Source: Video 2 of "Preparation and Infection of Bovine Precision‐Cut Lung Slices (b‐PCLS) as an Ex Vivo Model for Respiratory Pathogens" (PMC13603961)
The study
A methods paper. Lung lobes from freshly slaughtered, clinically healthy cattle (2-3 years old) are filled with 1.5% low-melting-point agarose, cut with a vibrating microtome into 300 µm slices, washed to remove agarose and cultured at 37°C for viability tests, infection experiments and RNA extraction.

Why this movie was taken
It belongs to the viability section of Basic Protocol 1, before any infection step. The day after slicing, each slice is examined under an inverted light microscope, and the share of the visible lining of the bronchiolar lumen with beating cilia is estimated by eye, as a percentage. The movie is a single grey-scale, transmitted-light view with no fluorescent marker, showing one bronchiole in cross-section at 20× magnification: the open lumen, its lining and the surrounding lung tissue. The exact age of this slice, frame interval and duration are not stated, and no clock is printed. A scale bar is at lower right, but its label is too small to read with certainty.

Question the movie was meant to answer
Is there ciliary activity along the lining of this bronchiole, and if so, where and over how much of it?

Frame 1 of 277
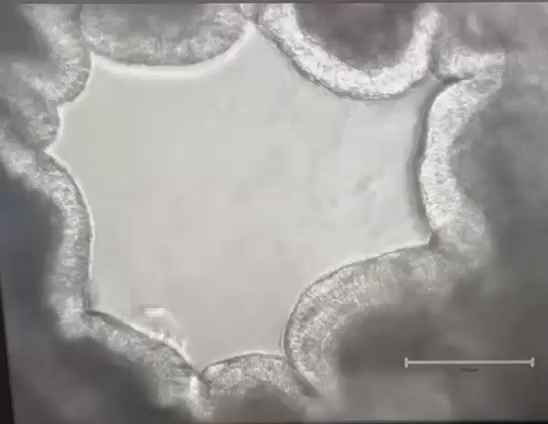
This is a bronchiole cut across within a bovine lung slice. A sheet of tall, closely packed epithelial cells lines its open lumen, and the mucosa bulges inward as rounded folds separated by narrow clefts. Such folding usually reflects smooth-muscle tone or recoil of the wall, though this view cannot tell which. The surrounding wall and parenchyma stay dark and blurred because 300 µm of tissue scatters the light.

In bronchioles generally, ciliated cells stand among secretory cells. Dynein motors burn ATP to slide the microtubules of each cilium's axoneme, so the cilia beat many times per second in coordinated waves that carry fluid, mucus and trapped particles along the airway. Beating therefore tests whether the cells survived slicing with energy supply and motile machinery intact.

At this moment the epithelium looks continuous and attached, its cells making a finely striated band around nearly the whole lumen, with no obvious bare stretches. The lumen is largely clear, apart from a little material, perhaps mucus or shed cells, against one fold and faint patches near the right-hand fold, which may be residual agarose, mucus or material outside the focal plane. A dark rim borders some folds, but it could be a ciliary fringe or an out-of-focus edge. Structure looks preserved; one still frame cannot show whether any cilia beat.

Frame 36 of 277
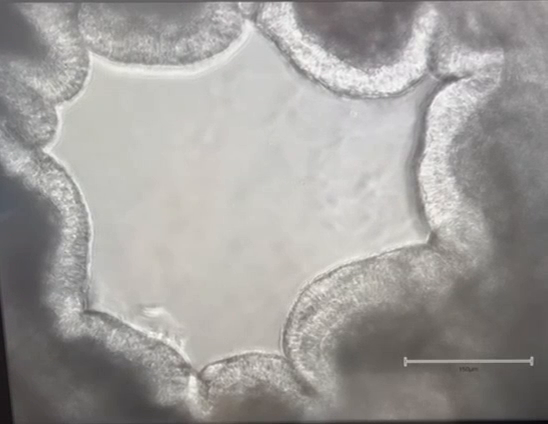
Cilia beat on the lower-right fold. Along the crown of that fold, the part that bulges furthest into the lumen, a thin pale fringe just outside the cells flickers in place, with one cycle about every 4-5 frames, while the cells beneath and the other folds show no such rhythm. Movement that repeats, and stays on the apical surface of one fold, fits ciliary beating and not a shake of the whole view. The frame interval is unknown, so the rate in beats per second is too, and a faster beat could be sampled as a slower one.

Neighbouring points only a few micrometres apart already flicker out of step, so no ordered wave can be followed along the crown. The dark rim beside the right-hand fold keeps its outline without a beat of its own, and is probably an optical edge or cilia out of focus.

The bronchiole otherwise holds its shape, with no visible smooth-muscle contraction or shedding. A tiny particle off the upper-right fold changes from a bright point to a fainter ring and, late in the interval, starts to drift a few micrometres toward the cleft beside the right-hand fold. The luminal patches keep their places.

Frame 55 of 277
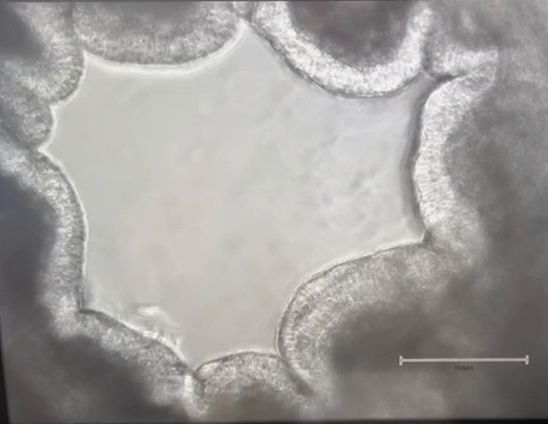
The cilia on the crown of the lower-right fold keep beating at about the same rhythm, one cycle every 4-5 frames, and the cells beneath stay still. Their ATP supply and dynein machinery are therefore working in this part of the lining.

Fluid also moves on the opposite side of the lumen. The tiny particle beneath the upper-right fold creeps along the epithelium toward the cleft beside the right-hand fold, by about 10 µm relative to the tissue if the scale bar reads 150 µm. It keeps the same heading through the interval, which fits a weak current better than random Brownian jitter. The epithelium beside it shows no detectable beat, so the current may come from the beating fold, from nearby cilia hidden by blur, or from convection or settling.

The patches deeper in the lumen hold their positions relative to the wall, and the material on the lower-left fold stays attached, perhaps as adherent mucus or agarose. The epithelium and folds are otherwise unchanged.

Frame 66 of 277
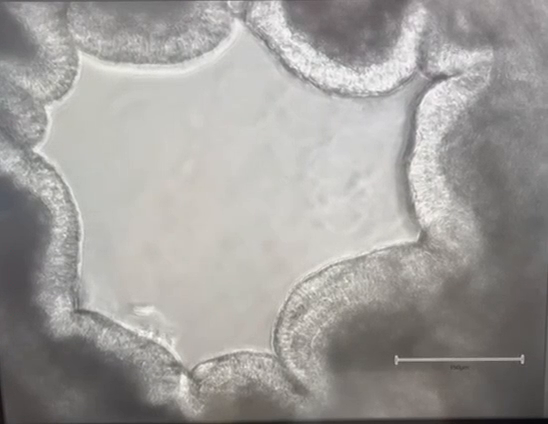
Ciliary beating continues on the crown of the lower-right fold, with its fringe flickering strongly and locally while the upper-right and right-hand folds show no matching rhythm.

The tiny particle under the upper-right fold keeps creeping along the epithelium toward the cleft, by a further 6-7 µm or so on the same heading, and grows fainter. It is probably leaving the focal plane, so whatever moves it seems to have a depth component as well as a path along the wall. Fluid driven by cilia could produce this, since it can turn where folds meet. Settling or convection still fits too, and one slow particle away from the beating crown cannot separate them.

The patches farther into the lumen and the material on the lower-left fold stay fixed relative to the wall. The epithelium stays attached and its folds keep their shape, so tissue structure is preserved as well as motility on one fold.

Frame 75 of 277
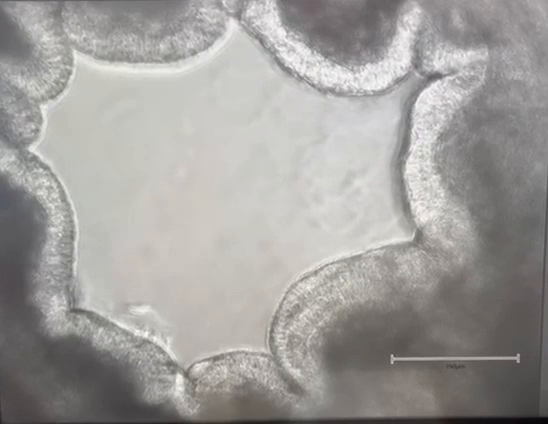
The cilia on the crown of the lower-right fold beat on at the same rhythm, so this activity is sustained and not a brief burst. The epithelium stays attached, the folds keep their curvature and the clefts neither open nor close, so the airway smooth muscle is not visibly changing its tone. The tissue and the scale bar shift together, so this movement belongs to the recording, not to the slice.

The particle that crept under the upper-right fold has become very faint but is not lost: a pale, widened ring can still be followed a few micrometres further toward the cleft. It is probably moving out of the focal plane while the weak current continues.

The luminal patches beside the right-hand fold keep their arrangement relative to the wall, so they are probably held in residual agarose or mucus, or lie beyond the reach of any ciliary current. The dark apical rim on that fold shows no beat, though short strokes there could still be blurred or lost in compression.

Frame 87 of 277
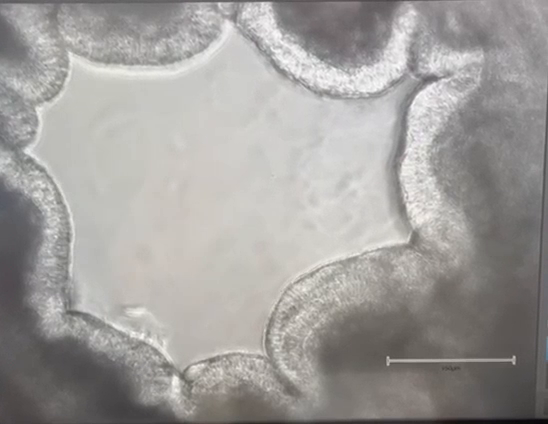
Ciliary beating persists on the crown of the lower-right fold, without a pause long enough to detect, while the rest of the lining shows no comparable rhythm. The epithelium stays attached, and the folds and clefts keep their shape as the whole view drifts together with its scale bar, so there is again no sign of airway smooth muscle contracting or relaxing.

A tiny speck becomes detectable in the open lumen, well away from the right-hand fold, and moves at most a micrometre or two relative to the wall over the interval. It probably came into focus by moving in depth. The faint ring under the upper-right fold still edges toward its cleft, now so defocused that its path is uncertain.

The patches near the right-hand fold and the material on the lower-left fold stay put. The beating stretch, about 90 µm long if the bar reads 150 µm, is a small part of the lumen's outline; cilia elsewhere may be absent, still, or beating out of view.

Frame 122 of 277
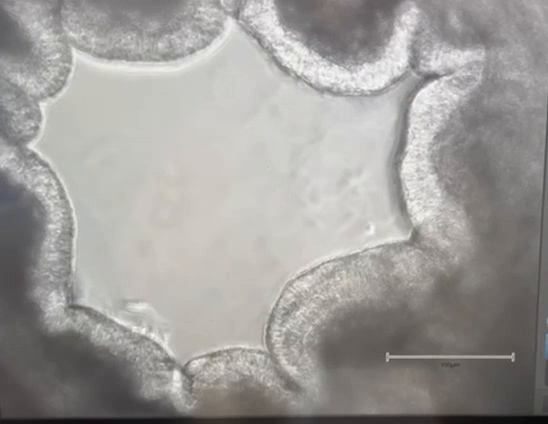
The lumen fluid beside the lower-right fold now shows its clearest movement so far, while the cilia farther along, on the crown of that same fold, keep beating. A small body, perhaps a shed cell or debris, comes into view next to the fold near its cleft with the right-hand fold. It moves away from the cleft and lifts off the fold, by nearly 20 µm in about as many frames, slowing as it goes. It also changes from a faint ring to a bright crescent, so it is probably tumbling, changing depth, or both.

The body travels along the surface toward the beating crown. Ciliary pumping could draw fluid this way, and the fold's edge between crown and cleft flickers more than the other folds, so some cilia may be active there too. Convection or detachment into an existing current could look similar.

The speck in the open lumen drifts steadily away from the right-hand fold, by about 10 µm, so central fluid is moving slowly as well. The patches close by stay put, which supports their being held in gel or mucus or lying at another depth.

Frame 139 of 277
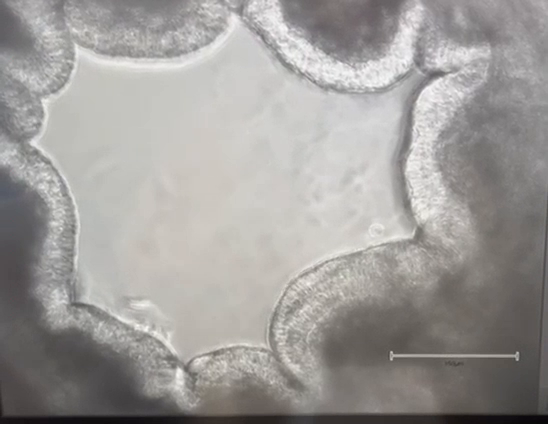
Ciliary beating on the crown of the lower-right fold continues at one cycle every 4 frames or so. Near the cleft on the same fold, the small body now moves mainly in depth. It broadens from a compact crescent into a wide, pale ring, as a cell or debris particle does when it leaves the focal plane. Having earlier appeared as a ring and then sharpened, it may have crossed that plane, so the tumbling and slowing may partly be changes of focus.

Its outward travel has also stopped. Measured against the tissue, it slips back by about 6 µm toward the fold surface and slightly toward the cleft. Such a turn with a depth component would fit a small circulation fed by cilia on this fold, but settling or convection remains possible.

The speck farther into the lumen grows hard to see but, where it can be followed, keeps drifting slowly away from the right-hand fold. The neighbouring patches, the epithelium and the folds hold their places, and the right-hand fold's rim shows no beat.

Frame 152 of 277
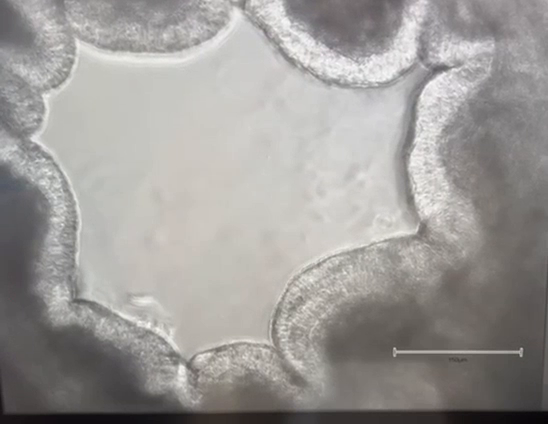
The fluid near the cleft between the right-hand and lower-right folds is probably turning back on itself, while cilia beat farther along the lower-right fold. The small body continues its slow return toward the cleft but now also lifts away from the fold, by about 7 µm relative to the tissue. It left the cleft earlier, so its path is starting to look curved. Settling alone would move it mainly in depth on an inverted microscope, and one steady stream would not reverse it, so a small local eddy fits better. Active cilia on the same fold make a ciliary drive plausible, although convection or a changing depth within layered flow is still possible.

The body's ring fades and breaks into an uneven, lobed outline, so it is probably still moving out of focus, and an irregular cell or debris fragment may also be rotating.

The speck in the open lumen is detectable again and has moved a further 4-5 µm away from the right-hand fold, on its earlier heading. The patches, epithelium and folds hold their places.

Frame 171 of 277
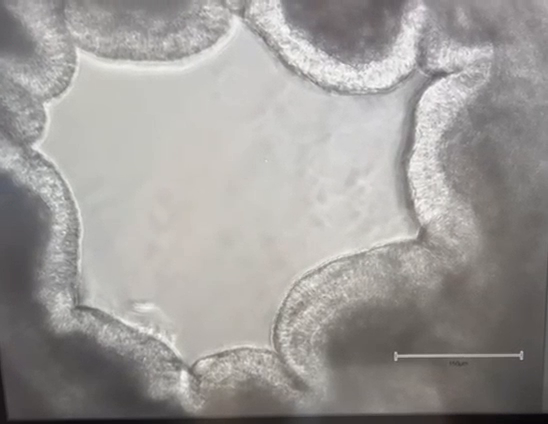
The small body near the cleft between the right-hand and lower-right folds is carried toward the right-hand fold as it leaves focus. Its broken ring pales and can barely be seen by the end, but it can be followed about 15-18 µm toward that fold, faster than in the previous interval and still rising off the lower-right fold. Defocus therefore explains its fading better than capture by the cells.

Its whole path, out from the cleft, back toward the fold surface and then off toward the facing fold, is curved, which strengthens the case for a local eddy, although the loop does not close in view. Cilia keep beating on the crown of the lower-right fold and could feed such an eddy; convection and drift in depth remain possible.

The speck in the open lumen sharpens and moves a further 4 µm or so away from the right-hand fold, so central fluid creeps in one direction while the eddy turns near the cleft. The luminal patches, folds and epithelium are unchanged, and the right-hand fold's rim shows no beat.

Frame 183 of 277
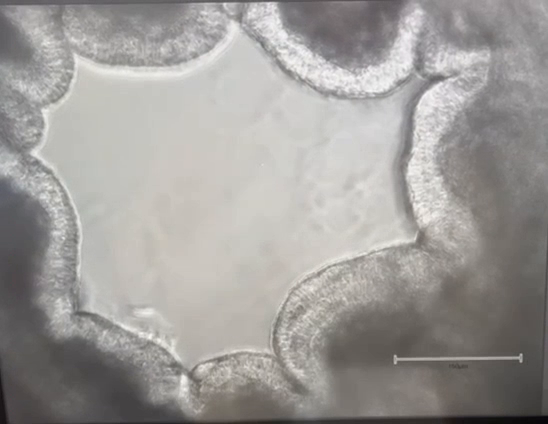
Cilia on the crown of the lower-right fold beat on, with the same local flicker at one cycle every 4-5 frames. The epithelium stays attached, and the folds and clefts keep their shape while the whole view shifts with its scale bar, so the airway smooth muscle is not visibly contracting or relaxing.

The tiny speck in the open lumen, now sharp, moves a further 2-3 µm away from the right-hand fold. The step is small, but it continues the heading it has kept since it appeared, so it is slow directed drift and not Brownian jitter. Fluid far from the beating surface would be expected to move slowly, because ciliary drag weakens away from the wall, though convection could also give a steady creep.

The small body near the lower-right cleft leaves only a faint, fading trace beside the right-hand fold, so it no longer tests the proposed eddy. The patches beside the right-hand fold keep their arrangement, and its dark apical rim shows no beat.

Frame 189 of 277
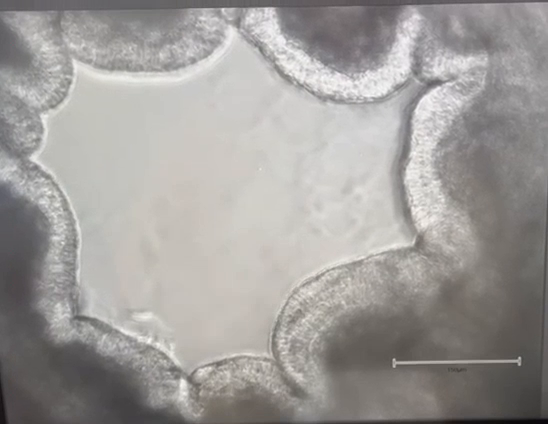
The bronchiole keeps the same pattern of activity over this short interval: the crown of the lower-right fold flickers with ciliary beating, and the other folds do not. The speck in the open lumen advances by about a micrometre or less, too little to judge within this interval alone but on the heading it has followed since it appeared. The fluid there is therefore slow, not stationary, and the speck is not held in gel.

The luminal patches beside the right-hand fold keep their arrangement, unlike the speck, so they are either anchored or at a different depth. No new particle passes along the right-hand epithelium, and its dark apical rim shows no beat. The epithelium remains attached and its folds keep their curvature.

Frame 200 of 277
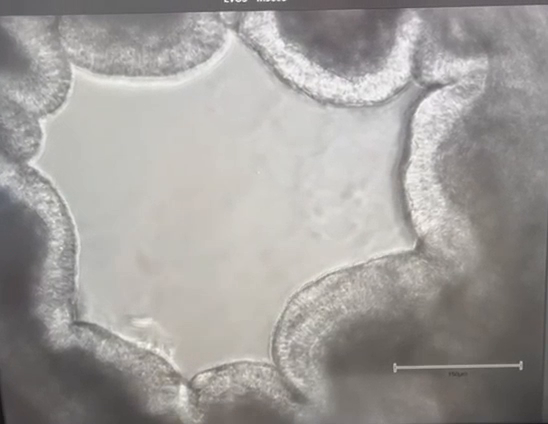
The cilia on the crown of the lower-right fold keep beating, but no equivalent movement reaches the lower-left fold. There the bright flake and the frayed strands beneath it keep their shape and attachment while the view shifts, with no visible swaying or shedding. They are therefore probably anchored as mucus, residual agarose or partly detached cell material. If cilia beat beneath them, their strokes are too small, too fast or too well shielded to move this load visibly.

A pale haze also persists in the cleft beside that fold. It could be trapped mucus or blurred cilia. A spot only about 10 µm long, on the neighbouring end of the left wall, flickers weakly at a rate similar to the beating crown, so a small ciliated patch there is possible but far less certain.

The speck in the open lumen drifts about 2 µm further from the right-hand fold, and the patches by that fold hold their places. The epithelium remains attached.

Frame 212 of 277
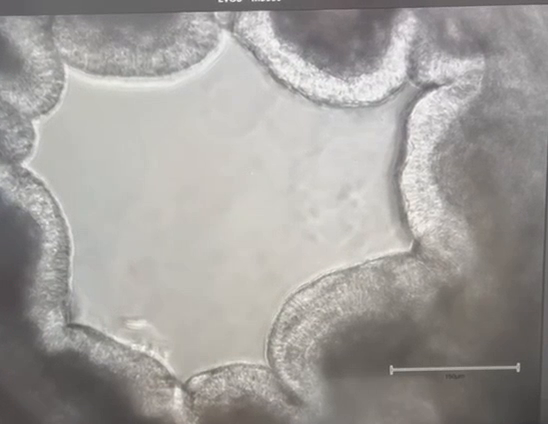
Ciliary beating continues on the crown of the lower-right fold, a little weaker in this interval but still well above the rest of the lining; focus or compression could account for the dip. The lumen looks very slightly wider, but the scale bar lengthens in about the same proportion, so the camera view has changed and the airway has not dilated. Smooth-muscle tone therefore appears steady, and the epithelium stays attached.

A new speck in the fluid between the upper-right and right-hand folds passes through focus and moves several micrometres away from the upper-right fold, alongside the right-hand one. Near-wall fluid is therefore still moving in this corner, where an earlier particle crept toward the cleft, although one short path cannot tell ciliary flow from convection.

On the lower-left fold, the flake and frayed strands keep their shape and anchorage. The speck in the open lumen creeps on by one or two micrometres, and the patches by the right-hand fold keep their arrangement.

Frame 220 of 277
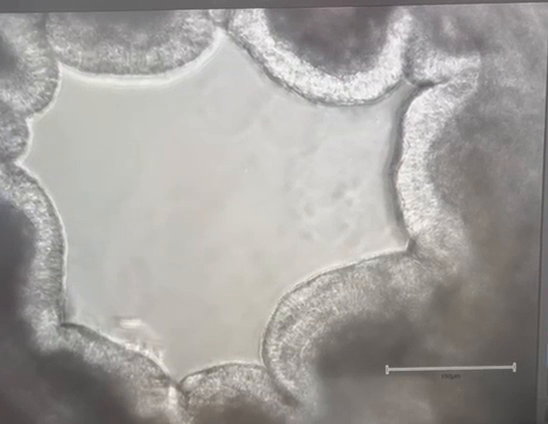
The cilia on the crown of the lower-right fold beat on, at one cycle every 4-5 frames. The epithelium stays attached and the folds and clefts keep their shape while the view shifts, so smooth-muscle tone appears steady.

The right-hand fold's dark apical rim, though far more conspicuous than the thin pale fringe on the beating crown, keeps its width and outline with no beat. If the scale bar reads 150 µm, this rim is several micrometres wide, within the known range for airway cilia. Yet it is thinner on neighbouring folds, and the upper-left fold has a bright edge instead. Light bending at a sloping cut wall could explain that contrast without cilia, so a dark rim alone cannot mark ciliated cells.

The speck in the corner between the upper-right and right-hand folds moves several micrometres further from the upper-right fold and brightens into focus. The central speck keeps creeping away from the right-hand fold, the patches by that fold keep their arrangement, and the flake on the lower-left fold stays anchored.

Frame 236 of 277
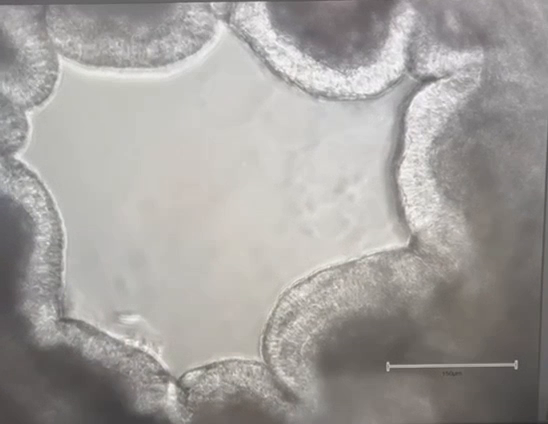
Cilia keep beating on the crown of the lower-right fold. The epithelium stays attached and its folds and clefts keep their shape as the view shifts, so smooth-muscle tone looks steady.

In the corner between the upper-right and right-hand folds, the speck that had been moving away from the upper-right fold comes to rest. It holds its place to within about a micrometre, so flow at that spot is now very weak, or the speck has reached slower fluid or mucus. The central speck, in contrast, moves about 3 µm further away from the right-hand fold on its steady heading. The current is therefore uneven from place to place, as expected when only part of the wall drives it, although convection within a folded space could also be uneven.

The fine dark dashes along the apical edge of the upper-right fold vary between frames, but in no order that suggests a beat or travelling wave. The patches by the right-hand fold and the flake on the lower-left fold stay anchored.

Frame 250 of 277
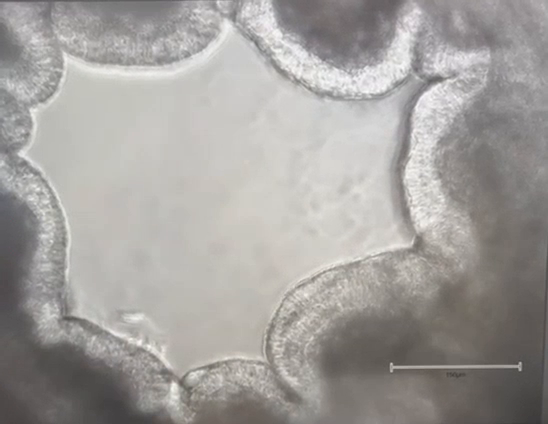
The crown of the lower-right fold still beats, slightly less distinctly than before but clearly more than any other stretch of the lining. The epithelium stays attached and its folds and clefts keep their shape, apart from a slight shift and distortion of the whole view, so smooth-muscle tone looks steady.

The speck between the upper-right and right-hand folds fades without a further path, probably by losing focus, so its fading is not evidence of transport. The central speck is fainter too but can be followed another 2-3 µm away from the right-hand fold, so the slow drift of the open lumen continues.

The larger patches beside the right-hand fold keep their mutual arrangement, and the flake and strands on the lower-left fold remain anchored, which still fits material held in mucus or residual agarose. The right-hand fold's apical rim shows no beat. With so few free particles near its cells, a thin current there could pass unseen.

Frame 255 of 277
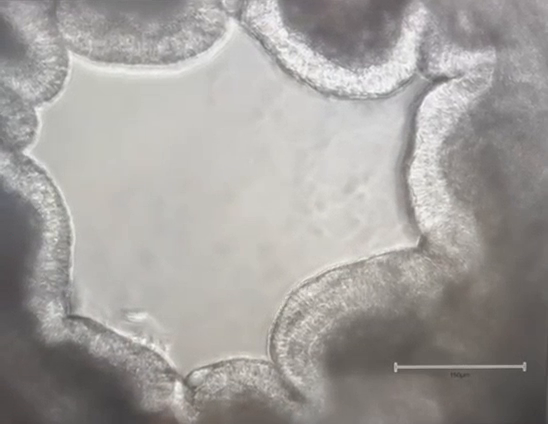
The bronchiole shows no change in its activity over this very short interval: the crown of the lower-right fold flickers with ciliary beating, and the rest of the lining does not. The epithelium and scale bar shift together, the folds keep their curvature and the clefts stay equally open, so the airway smooth muscle is neither contracting nor relaxing measurably.

The patches beside the right-hand fold keep their spacing from one another and from the epithelium, although their edges sharpen slightly. That fits material held in residual agarose or mucus, with a small change in focus or compression rather than transport. The flake on the lower-left fold also stays anchored.

Along the upper-right and right-hand folds, the dark apical edge shows no ordered stroke or wave. This does not show that those cells lack beating cilia, because their strokes could lie at another depth or be blurred.

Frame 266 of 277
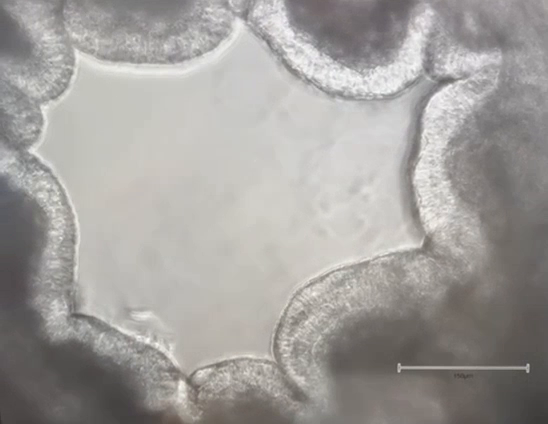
Ciliary beating continues on the crown of the lower-right fold. The epithelium stays attached, and its folds and clefts keep their shape while the view shifts and distorts slightly, so the airway smooth muscle is not visibly changing its tone.

Just off the apical edge of the upper-right fold, a faint smudge has no firm outline and does not travel along the epithelium. It lacks the rhythm of the beating crown, so it could be mucus, a defocused particle or a compression effect, and it is not evidence of flow. The faint central speck creeps about 2 µm further from the right-hand fold.

The patches beside the right-hand fold look clearer but keep their mutual arrangement, as material held in residual agarose or mucus would. The flake and strands on the lower-left fold stay anchored, and the right-hand fold's dark rim shows no ordered stroke or wave.

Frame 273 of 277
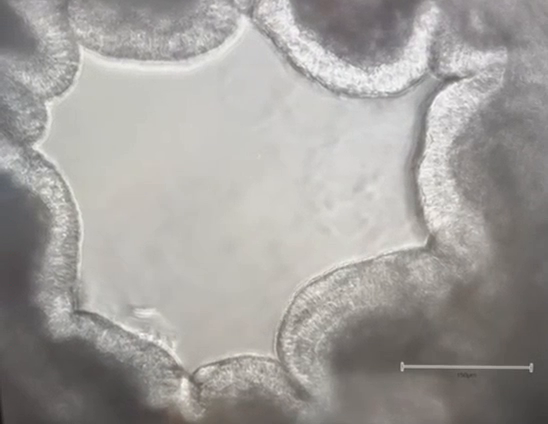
The cilia on the crown of the lower-right fold are still beating, with no sign of running down. The epithelium stays attached and its folds and clefts keep their shape as the view shifts and distorts slightly, so smooth-muscle tone looks steady.

The tiny bright speck in the open lumen, well away from the right-hand fold, brightens toward the end of the interval. It lies where the earlier slow drift would have brought it, so it is the same central speck coming back into focus or becoming clearer as compression changes. Its advance here is less than a micrometre, too short to measure alone.

The faint smudge beside the upper-right fold persists without travelling along the cells, and the patches by the right-hand fold keep their arrangement, which still fits material held in mucus or residual agarose. The flake on the lower-left fold stays anchored, and the right-hand fold's dark rim shows no ordered stroke or wave.

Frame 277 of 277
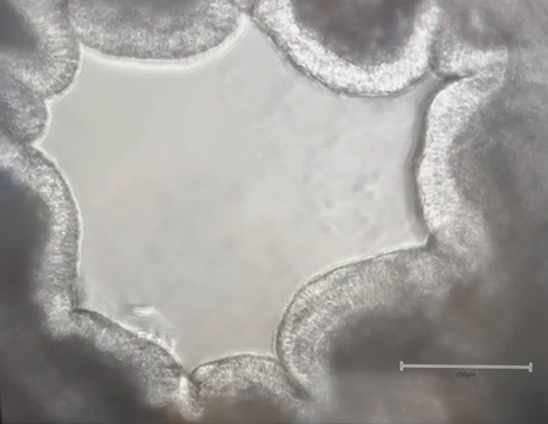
The bronchiole ends the movie structurally preserved and with cilia still beating on the crown of the lower-right fold. The folds keep their shape and the epithelium stays attached. The central speck remains visible and barely moves over these last few frames, the end of a slow, steady drift of roughly 40 µm away from the right-hand fold. The flake on the lower-left fold and the patches by the right-hand fold stay anchored.

On the left-hand folds, the cells stay finely striated beneath a bright apical edge that shows no ordered stroke. The scale label reads 150 µm, making the epithelium roughly 35-40 µm tall. Airway cilia, generally several micrometres long, form only a thin fringe, easily lost to blur, slope of the cut edge or compression.

Over the whole movie, rhythmic beating is clear along about 90 µm of the lining, some 6% of the visible outline, and weaker, irregular flicker extends along the same fold toward the right-hand cleft. This is a minimum, because cilia beating out of focus would be missed. The slow particles show that the fluid moves, but not what moves it.

